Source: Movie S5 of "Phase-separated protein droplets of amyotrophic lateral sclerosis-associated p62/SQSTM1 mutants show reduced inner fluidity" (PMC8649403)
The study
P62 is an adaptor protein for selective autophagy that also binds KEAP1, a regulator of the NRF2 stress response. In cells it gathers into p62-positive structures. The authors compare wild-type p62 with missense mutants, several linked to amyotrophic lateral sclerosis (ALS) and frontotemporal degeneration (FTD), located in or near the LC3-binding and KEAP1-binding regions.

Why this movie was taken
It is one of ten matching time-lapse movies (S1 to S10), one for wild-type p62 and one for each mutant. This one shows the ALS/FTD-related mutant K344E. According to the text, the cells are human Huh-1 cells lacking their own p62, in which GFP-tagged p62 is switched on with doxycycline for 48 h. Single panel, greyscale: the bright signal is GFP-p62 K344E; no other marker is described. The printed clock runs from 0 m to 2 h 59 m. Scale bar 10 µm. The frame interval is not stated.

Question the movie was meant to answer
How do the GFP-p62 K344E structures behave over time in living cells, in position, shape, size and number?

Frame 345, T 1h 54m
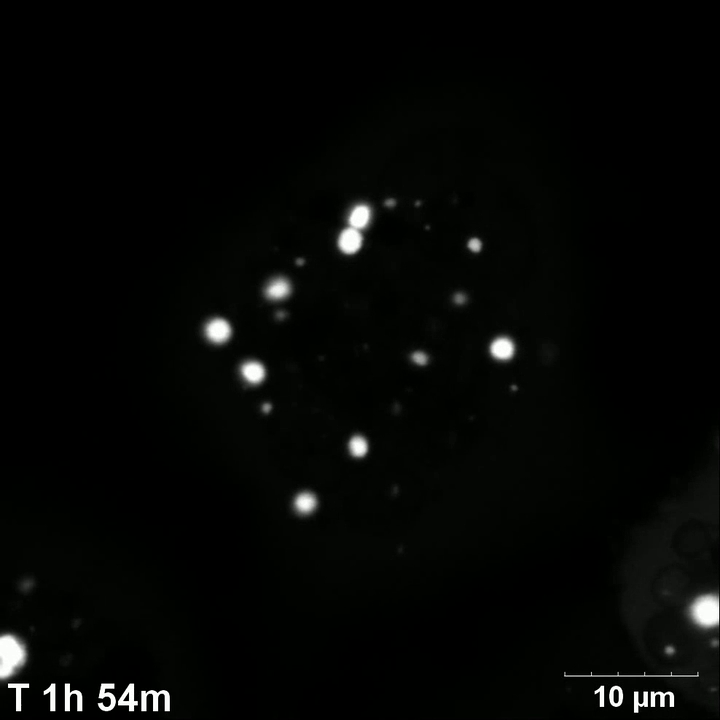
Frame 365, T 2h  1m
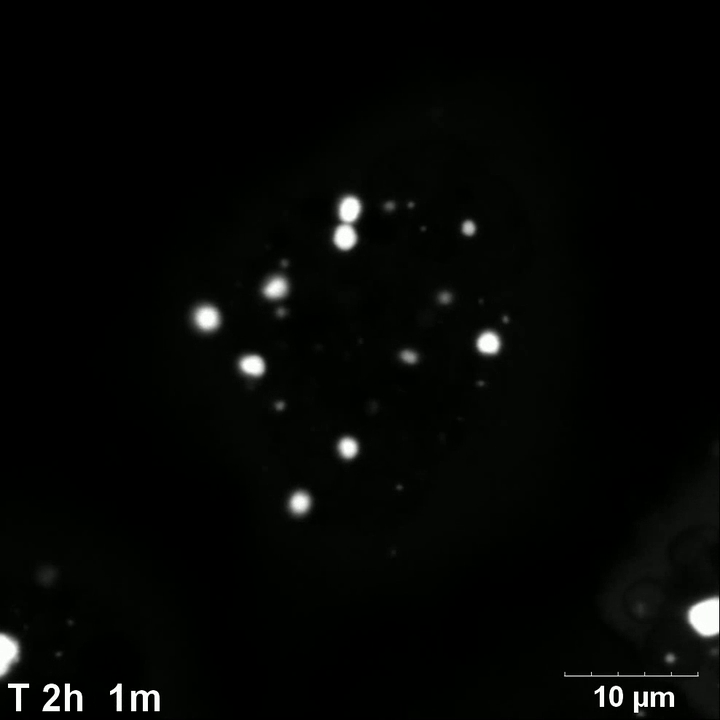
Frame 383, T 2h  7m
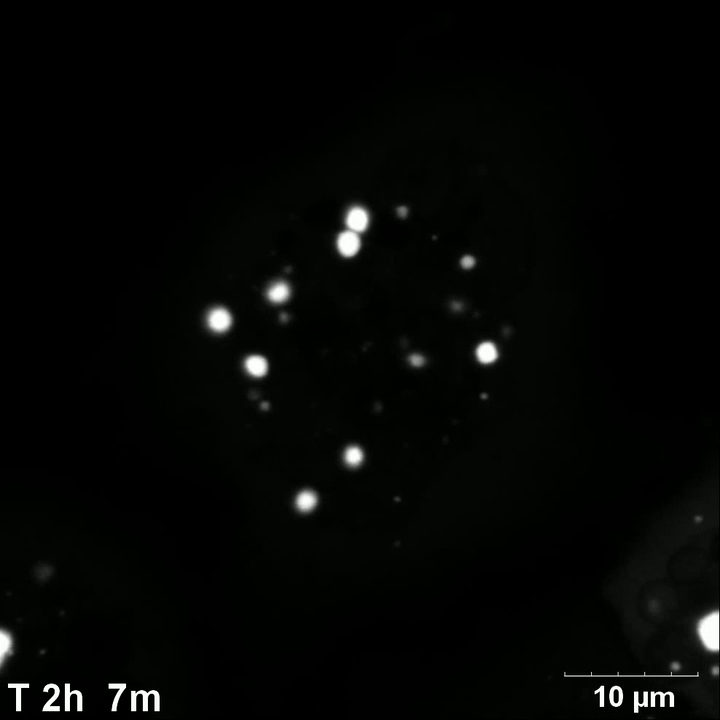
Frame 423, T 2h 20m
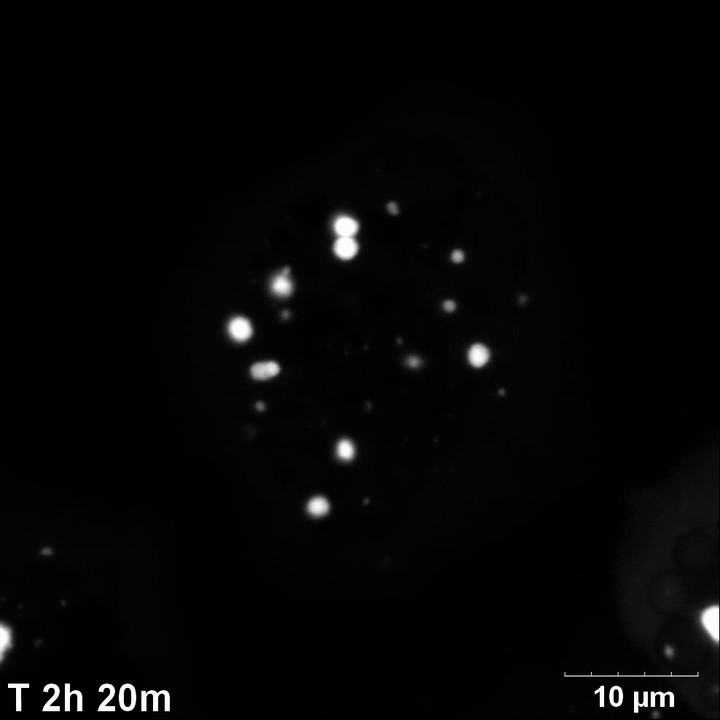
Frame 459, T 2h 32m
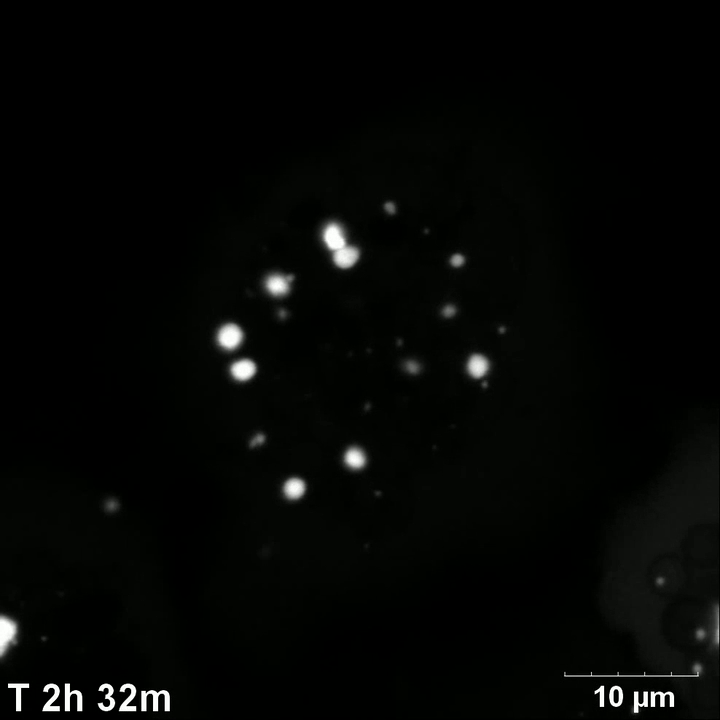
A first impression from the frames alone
Two large bodies press together for about an hour and pivot without coalescing, though small bodies fuse within minutes. Seen: spacing narrows to about 1.5-2 µm. The upper body broadens across the shared axis around 2h 12m-2h 20m, the pair pivots around 2h 28m-2h 33m, and the notch persists to 2h 59m. A small satellite, by contrast, docked at 37m and was rounded in by about 46m. Established: two liquid droplets in true contact should form and widen a neck, more slowly if larger or more viscous. Inference: either a barrier lies between them (membrane, filament layer, aged skin, surface-bound protein) or they are offset in depth. Flattening along the shared face favours real contact. Pivoting as a unit suggests adhesion without mixing, perhaps a size- or age-dependent block on fusion.

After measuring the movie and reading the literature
Touching p62 droplets often wait before fusing
One pair of large mutant p62 droplets stayed close for about an hour without clearly merging, but two wild-type pairs and one other mutant pair also lingered in near contact, so this single pair does not show a special barrier or a mutant-specific defect.

What cannot be tested comes first: there is no z-stack, half-bleach of a pair or interface marker, so true contact and any barrier are untested. The K344E result is one pair in one cell.

p62 bodies are gel-like condensates that occasionally merge. Here the two top bodies approach from about 3 µm to 1.57 µm by 141-150 min, and the pair turns from about -20° to +45°. Near contact with a visible dip totals 70.5 min, but the longest unbroken run is 15.5 min. The midline brightens to 249 at 150 min, falls to about 122 near 156 min and 168 min, and is 252 at the end. The gap re-opens, so this is not a fixed junction. The final frames are saturated, so fusion may be starting there. Broadening across the axis is about 10% at 140-150 min and absent at 150-160 min.

The midline light does not demand a bridge, because summed blur predicts at least as much in every median bin. That test is weak: up to 18% of single frames exceed it and it clips at close spacing. The lower body also dims during the turn, so depth or focus differs.

The proposed contrast with small bodies is poor. The one satellite that fused had first waited about 35 min beside another body.

Across movies, 4 of 6 tracked pairs lingered over 10 min: K344E 70.5, WT 34.5, WT 16.5, D337E 18.5 min. Against this, an L341V pair fused after 1.5 min and a second K344E pair never came near contact. In 3 of 3 tracked fusions (WT, D337E, L341V) the dip filled within a few minutes and spacing fell. The D337E pair touched at about 40 min, parted and fused at about 84 min. The K344E total is the longest, but it was watched for 180 min against about 45 and 36 min for the WT pairs, and unbroken runs are similar (15.5 against 12.0, 6.5 and 12.0 min). The 34.5-min WT pair did not clearly fuse together first.

So lingering is seen in WT and is not specific to K344E. I favour delayed onset of fusion (about 60%), with depth offset next (about 25%). The cause of the wait is inferred. The paper reports occasional fusion and lower K344E mobile fraction but, in what I read, no contact times. The nearest opened paper, PMC7782522, already calls p62 bodies low-liquidity gels that occasionally fuse. What remains new is a handful of contact times, of modest interest.

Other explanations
1. Depth offset or projection overlap (about 25%, may coexist). For: spacing below summed radii, gap re-opens, lower body dims at 153-170 min (pixels at or above 250 fall from about 195 to 0-30). Against: at spacing below 2 µm the midline lies below the additive prediction (204 against 255 at 1.6-1.8 µm), which suggests the bodies exclude one another to some degree, and the pair turns together. Untested: no z-data.
2. Stable barrier at the interface (membrane, filaments, aged skin), about 10%. For: long time without clear merger, notch visible, slight broadening at 140-150 min. Against: contact was intermittent; other lingering pairs (WT 16.5 min, D337E 18.5 min) later fused. Untested: no marker.
3. K344E-specific block from lower fluidity, about 5%. For: longest total contact; reduced K344E mobile fraction (Fig 7C). Against: 2 WT pairs also linger; a K344E satellite fuses; K344E t50 is like WT. n = 1 pair.
4. Size-dependent block. Against: a larger WT pair (summed radii about 2.5 µm, but unequal in size) fused. An equal-sized large K344E pair that fuses was not found, so it is weakened, not excluded.

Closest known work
Nearest opened: PMC7782522, same group, Huh-1 GFP-p62 bodies are low-liquidity gels that occasionally fuse. Same: cell type, bodies, fusion. Different: passages read give no contact or waiting times. What is left as new is only a small set of contact times (6 pairs).
PMC8649403 (opened, source): occasional fusion, reduced inner fluidity; no contact timing found.
PMC5939046 (opened): p62 bodies fuse and recover slowly; no failed fusion in passages read.
PMC11864674 (opened): proposes ageing of mutant droplets; no fusion data in passages read.
PMC8514506 (opened): viscoelasticity sets fusion time in vitro; PGL-3 relaxation slows to 11 min on ageing; not p62.
PMC13270050 (opened): search for fusion passages returned nothing relevant; abstract describes fluid-to-gel tuning of p62 bodies.
PMC11788481, PMC8316449 (abstract openings only): simulated arrest or surfactant limits on coalescence.

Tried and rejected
Duplicated frames as the cause: rejected, they are regular.
Neck width as proof of a junction or bridge: rejected because of saturation and blur.
Additive-blur test: one-sided and weak. For K344E medians were below prediction in every bin, but up to 18% of single frames (70-100 min) exceeded it. It clips at 255 at close spacing and over-predicts in WT. It did show a modest excess in D337E just before fusion (0.76 against 0.67 in the 80-90 min bin), but reads near 1.0 during all fusions, so it cannot exclude a bridge in K344E after about 125 min.
Second K344E pair (left): no near contact, so no within-movie repeat of a large pair.
Checks were badly cropped, replaced by 4 and 13; a check failed on memory, replaced by 39.

